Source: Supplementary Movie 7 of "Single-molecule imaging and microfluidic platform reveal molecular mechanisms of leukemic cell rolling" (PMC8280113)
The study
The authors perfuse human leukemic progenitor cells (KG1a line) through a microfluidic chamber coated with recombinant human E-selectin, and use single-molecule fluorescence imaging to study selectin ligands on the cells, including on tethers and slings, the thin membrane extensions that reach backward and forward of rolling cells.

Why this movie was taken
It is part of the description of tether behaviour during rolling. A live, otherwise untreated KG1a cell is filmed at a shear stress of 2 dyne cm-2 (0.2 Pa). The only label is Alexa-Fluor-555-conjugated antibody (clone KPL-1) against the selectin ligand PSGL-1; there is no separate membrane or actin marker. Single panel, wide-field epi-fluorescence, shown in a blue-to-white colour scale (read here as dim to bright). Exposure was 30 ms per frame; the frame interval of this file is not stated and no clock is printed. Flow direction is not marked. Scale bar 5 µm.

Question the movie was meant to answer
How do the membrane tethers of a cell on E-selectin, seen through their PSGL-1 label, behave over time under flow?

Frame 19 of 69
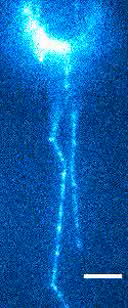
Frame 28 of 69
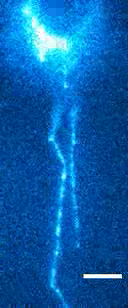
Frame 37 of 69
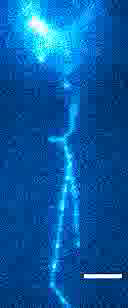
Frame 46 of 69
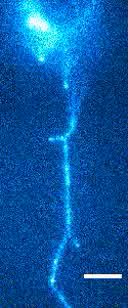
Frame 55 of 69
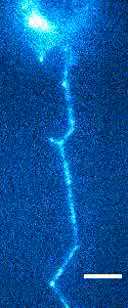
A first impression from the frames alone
A zipping junction drives PSGL-1 apart in both directions, and one cluster reverses as the junction passes. Seen: the junction runs outward about 15-17 µm. Ahead of it the outer clusters slide 4-5 µm away from the cell, and behind it clusters move 2-4 µm toward the cell. The large slides occur around merging. Outward travel is only about a quarter of the junction's travel, and the slide begins around frame 28, slightly before the arms visibly meet. Inference: merging two tubes into one expels surplus tube membrane, so zipping would act as a local pump that redistributes adhesion ligand without motors. The early start may mean that the first contact lies in the blurred region near the body.

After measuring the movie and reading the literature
Merging cell tethers push adhesion molecules both ways
In one filmed leukemia cell, as two thin membrane strands zip together into one, patches of the adhesion molecule PSGL-1 slide several micrometres outward ahead of the zip and back toward the cell behind it, probably because surplus membrane is squeezed out.

What could not be tested comes first: there is no membrane dye, no second protein, no tube radius and no other cell, so the motion is seen but its cause is inferred.

A KG1a cell on E-selectin trails membrane tubes dotted with PSGL-1 clusters. The first reader said that as two tubes zip together, clusters ahead of the junction slide away from the cell and clusters behind slide toward it. Kymographs along the traced tubes show this plainly. The junction runs outward at 7.35 px/frame (about 34 µm/s, taking 0.03 s/frame from Fig. 8a). Long-arm clusters move out at 1.4-1.8 px/frame, 4-5 µm; stem clusters return about 5 µm. One cluster seems to reverse at the junction, but a cluster of the other arm arrives there too. Surface anchors stay still.

The reader missed an internal repeat. Around frames 11-16 the short left tether zips onto the long arm, which slides 2 µm while the right tether stays still. Outward sliding thus accompanies 2 of 2 mergers in this one cell; the two-way pattern was visible in 1 of 1.

The reader proposed expulsion of surplus membrane. With equal radii the junction speed should equal the summed speeds along the three branches; the sum reaches 64-97% of it, depending on the frames used. The stem carries 0.55-0.67 of the arms' summed label, where tubes lying side by side would give 1, and the arms brighten during zipping. This favours coalescence of fluid tubes over adhesion alone.

Several measurements sit badly with a simple pump. Slides begin 2-3 frames before visible contact in both mergers. The slide slows at frames 31-33 while the junction advances, and continues briefly after it reaches the tip. Cluster spacing shrinks. The first contact may lie in the out-of-focus zone, but an unseen release near the cell could also start both events. Movie 5 shows one coordinated slide without any merger. I put expulsion at about 70%.

No other movie opened has a testable merger. Movies 4 and 5 show only slow one-way drift otherwise.

The paper reports the merger, not the ligand flow, and treats PSGL-1 motion as random diffusion. Tube coalescence and freed membrane are known from vesicles, and the nearest paper I opened, a 2021 review, left open whether it occurs in rolling neutrophils. What remains as new is the measured two-way sliding of a receptor in one merger. A membrane dye with a second protein, in more cells, would decide the cause.

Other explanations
(a) Release of an unseen near-cell attachment, or a tension change, that slides the long arm and also brings the tubes together. For: early onset in 2 of 2 mergers; Movie 5's slide without a merger. Against: two-way motion diverging at the moving junction, and right arm still in merger 1. About 15%, and may contribute alongside expulsion.
(b) Side-by-side adhesion without fusion. Predicts stem label equal to the sum and clusters that stay put; observed 0.55-0.67 and 4-5 µm slides. About 5%; a compressive display scale weakens the label test.
(c) Cell movement as driver. The cell creeps about 16 px downstream over frames 1-45, through the quiet interval too; pulling should draw clusters toward the cell. About 5% for the outward part; for the inward part it may add something. Whether mergers speed the cell was not tested.
(d) Diffusion: D=0.17 µm2/s gives about 0.4 µm in 0.5 s with no shared direction. Excluded.
(e) Drift, focus, splicing: anchors still, opposite motions in one frame. Excluded.
(f) PSGL-1 moving over still lipid: untested without a membrane marker; about 5%.

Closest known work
Nearest opened besides the source: PMC8230032 (Biomechanics of Neutrophil Tethers, 2021; passages). It summarises Cuvelier et al. 2005: close vesicle tubes merge because this is energetically favourable and reduces tension and use of membrane reservoir; it says it is not known whether this happens in rolling neutrophils and suggests it could stabilise rolling. Same: coalescence and freed membrane. New here: measured two-way sliding of a receptor during one such merger.
PMC8280113 (source; passages and Fig. 8 opened): same merger, no ligand flow reported.
Cuvelier et al. 2005: not read (guessed id not in the collection; not returned by searches), so receptor or lipid flow may already be described there.
PMC11494354 (ER liquid network; abstract opening only): tension-driven junction motion. PMC4928115 (abstract only): tether breakage, not merging.

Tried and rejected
Fixed-band kymograph mixed both arms. First right-arm trace jumped onto the long arm; discarded and retraced in a corridor. Automatic junction detection failed before frame 34; by-eye positions used. Cell-edge detection was too noisy. Velocities in windows the junction crosses were ignored (low coefficients). Track C jumped between spots and was dropped. The tip centroid after frame 45 is contaminated by the junction. My first draft gave 90-97% closure of the area budget; it relied on selected frames and is widened here to 64-97%.

